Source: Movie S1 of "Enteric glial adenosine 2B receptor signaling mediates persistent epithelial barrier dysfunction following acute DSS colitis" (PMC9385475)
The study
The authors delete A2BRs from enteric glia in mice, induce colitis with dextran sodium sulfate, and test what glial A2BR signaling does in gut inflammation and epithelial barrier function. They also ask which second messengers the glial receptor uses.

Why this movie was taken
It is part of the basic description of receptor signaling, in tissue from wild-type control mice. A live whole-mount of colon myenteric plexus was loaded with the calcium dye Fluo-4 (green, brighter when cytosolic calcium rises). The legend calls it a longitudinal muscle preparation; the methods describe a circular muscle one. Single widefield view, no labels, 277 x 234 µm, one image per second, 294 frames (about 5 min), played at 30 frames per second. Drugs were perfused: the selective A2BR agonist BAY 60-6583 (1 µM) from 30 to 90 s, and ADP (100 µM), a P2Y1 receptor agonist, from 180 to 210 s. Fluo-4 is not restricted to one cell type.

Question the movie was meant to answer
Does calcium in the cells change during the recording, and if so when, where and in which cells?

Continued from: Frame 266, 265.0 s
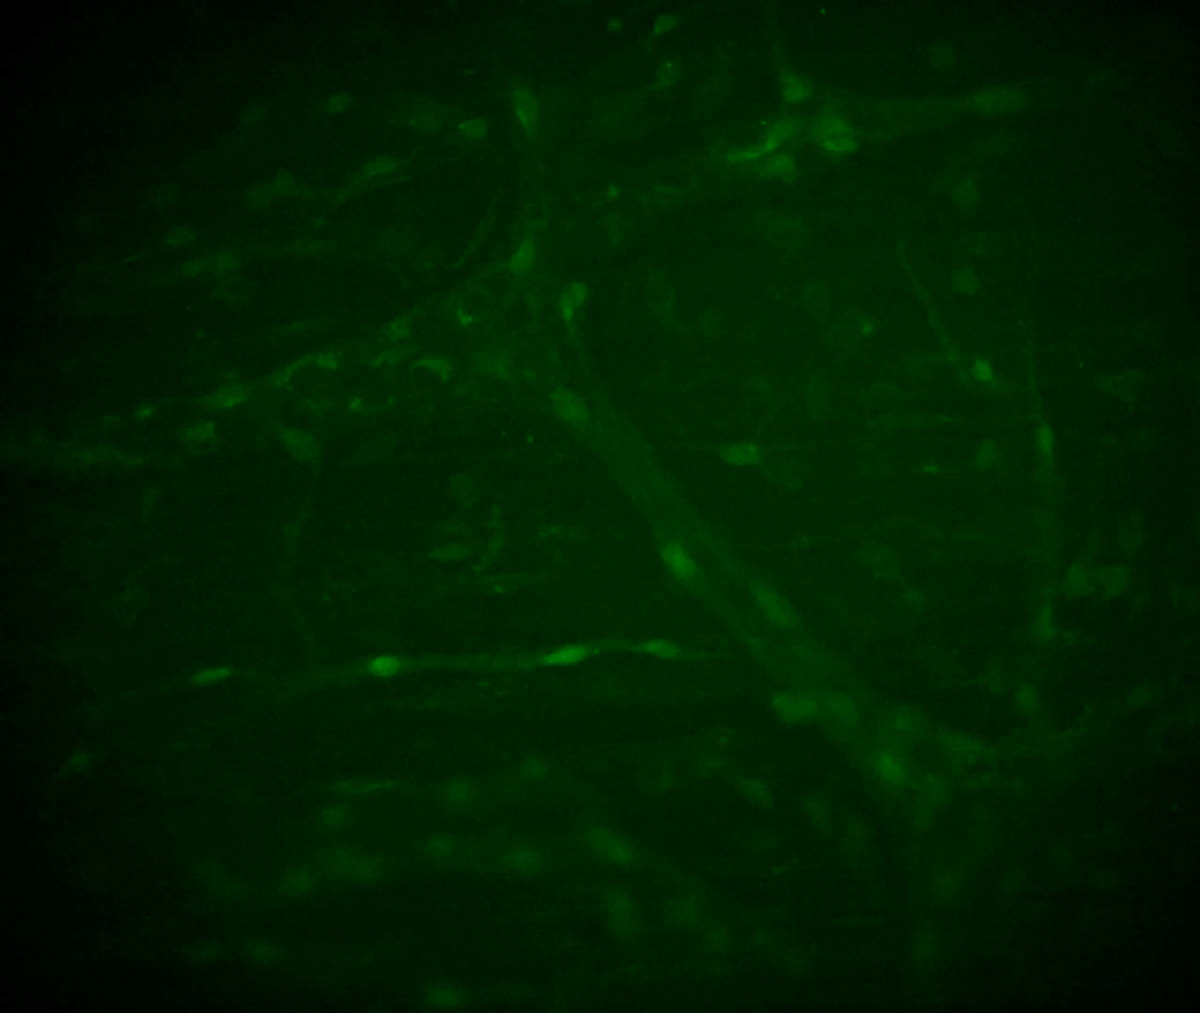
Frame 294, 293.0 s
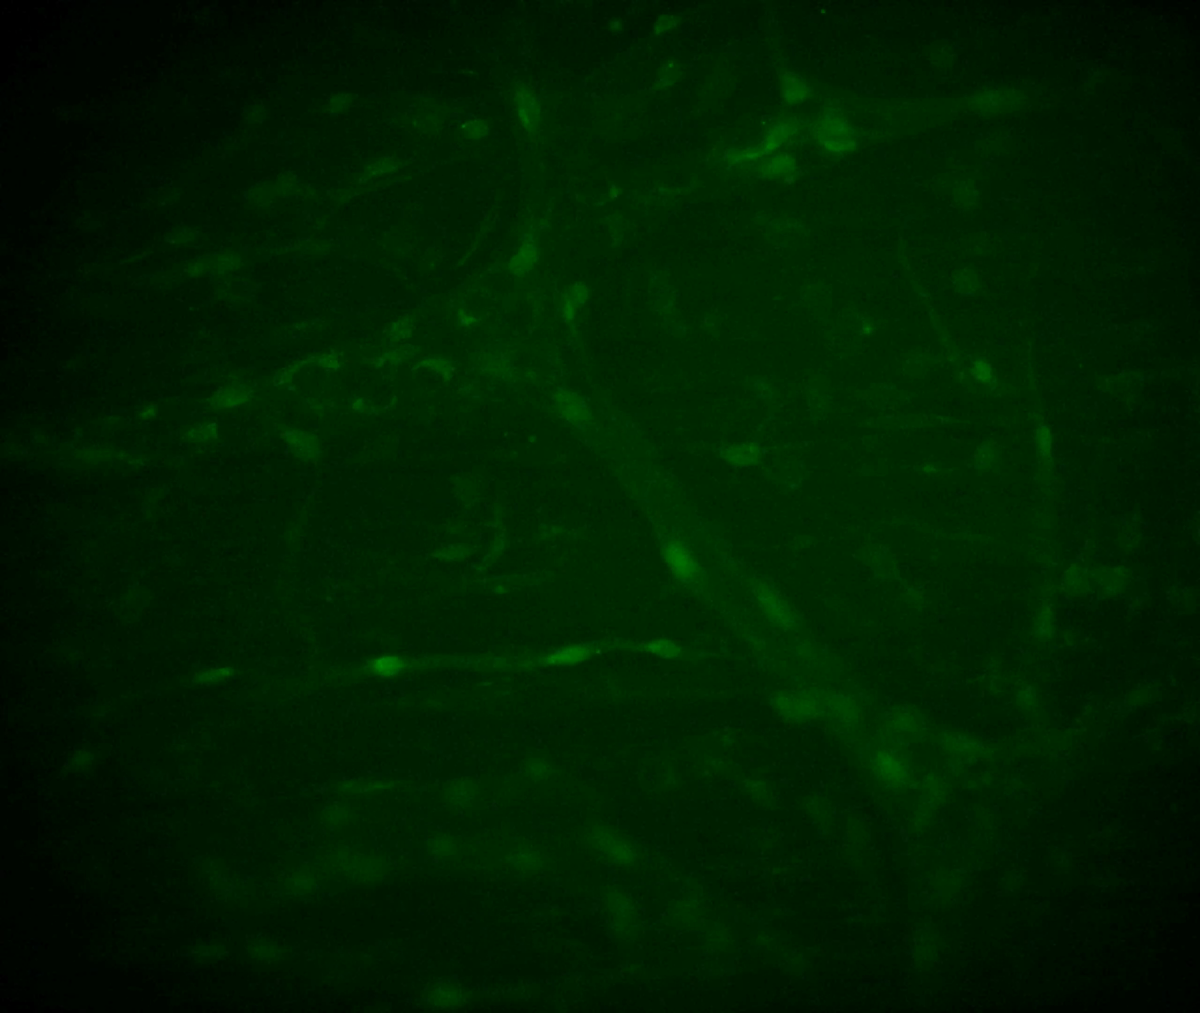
The plexus has returned to a quiet, low-calcium state, with no new spike or recruitment in it from 265 to 293 s; only a faint muscle-layer body flickers briefly. Fluo-4 in both clusters and along the tract is nearly flat apart from slight fading and small changes from tissue movement, so most calcium had already been cleared. On the long lower strand, both late responders have lost most of their rise. The spindle cell that still stands out between them is the one that was bright before any drug and never responded, so loading or high resting calcium explains it better than slow clearance. Shortening along the muscle striations slows and holds at just over 1%, so any contraction outlasts the glial calcium signal.

Stores have probably refilled, though no second challenge tests that. The long quiet before and after the response makes spontaneous activity an unlikely cause and fits a transient ADP-evoked response.

Many of these probable glia can therefore raise calcium, yet during BAY 60-6583 only the rounded cell at the lower cluster's edge, with faint flickers beside it, showed a small, brief rise. That argues against strong, general A2BR coupling to calcium here and is compatible with cAMP signalling, but this recording does not measure cAMP, confirm A2BR activation or identify the cells.

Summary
Enteric glia surround myenteric neurons and line the tracts between ganglia, where they sense purines. P2Y1 typically acts through Gq and IP3 to release stored calcium, whereas A2BRs typically raise cAMP through Gs. From 0 to 214 s the plexus was almost silent. The clearest exception was the rounded cell where the tract meets the lower cluster, which rose by about a quarter at 81-86 s, during BAY 60-6583, with faint flickers beside it at about 80 and 108 s. The lower cluster's brightest cell crept up by about 9% around 188 s, and thin muscle-layer bodies flashed for a second or two (67, 128 and 176 s). A focus shift came at about 123-133 s. From 215 s, 35 s after the ADP switch, the same rounded cell, a cell with a thin process and some muscle-layer bodies fired, followed by cells of the lower cluster by 220-225 s. At 231-239 s these cells fired again, both clusters lit as branched nets around dark spaces, and strand cells followed until 245 s. Calcium then fell, first in the lower cluster and later in the upper, and the plexus was quiet by 265-293 s. From about 224 s the tissue slid and then shortened by just over 1% along the muscle striations. This movement and uneven focus make amplitudes approximate.

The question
Calcium does change. During BAY 60-6583 and the long wash it stays near rest in nearly all cells, with one small transient at 81 s. It then rises strongly but transiently in the ADP phase, from 215 s, peaking around 235-242 s and largely recovering by 265 s. The response occupies both clusters, their strands and several muscle-layer bodies. The movie answers when and where clearly, but which cells only partly: position and branching suggest mainly glia, without a marker. The order of drugs, with no ADP-only or vehicle run, leaves the link to ADP strong but not exclusive. If BAY 60-6583 was delayed as ADP was, the 81 s transient falls while agonist was present, but one event cannot be told from spontaneous activity. Missing calcium elsewhere does not prove that A2BRs were activated or raised cAMP.

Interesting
First, the response comes in two rounds. About a dozen sites fire at 215-225 s and again 12-16 s later, including bodies over the muscle with no visible link to the plexus; the upper cluster joins only the second round, within the same second as the lower one about 140 µm away, while mid-tract bodies stay flat. A recurring shared trigger, such as two pulses of ADP in the bath or purine released by neurons, fits better than independent IP3 oscillations, but is unproven. A dye tracking drug arrival, tetrodotoxin, P2Y1 antagonists and connexin-43 blockers could separate these.

Second, the cell that rose during BAY 60-6583 was also one of the first and strongest to answer ADP. It may be a type with A2BRs coupled to Gq or simply the most excitable cell in view. Repeats with vehicle and an A2BR antagonist would tell.

Third, responding nets leave dark, rounded spaces, and the crescent-shaped cells prominent at rest (185 and 293 s) are not the strongest responders. This could mean distinct glial states or different focal planes. Glial GCaMP, confocal stacks and later GFAP/S100β and HuC/D staining could resolve it.

Fourth, the muscle shortens slowly as the glial signal fades. I am confident of the deformation, but not that ADP or glia caused it; force recording with P2Y1 block and a vehicle switch would test that.

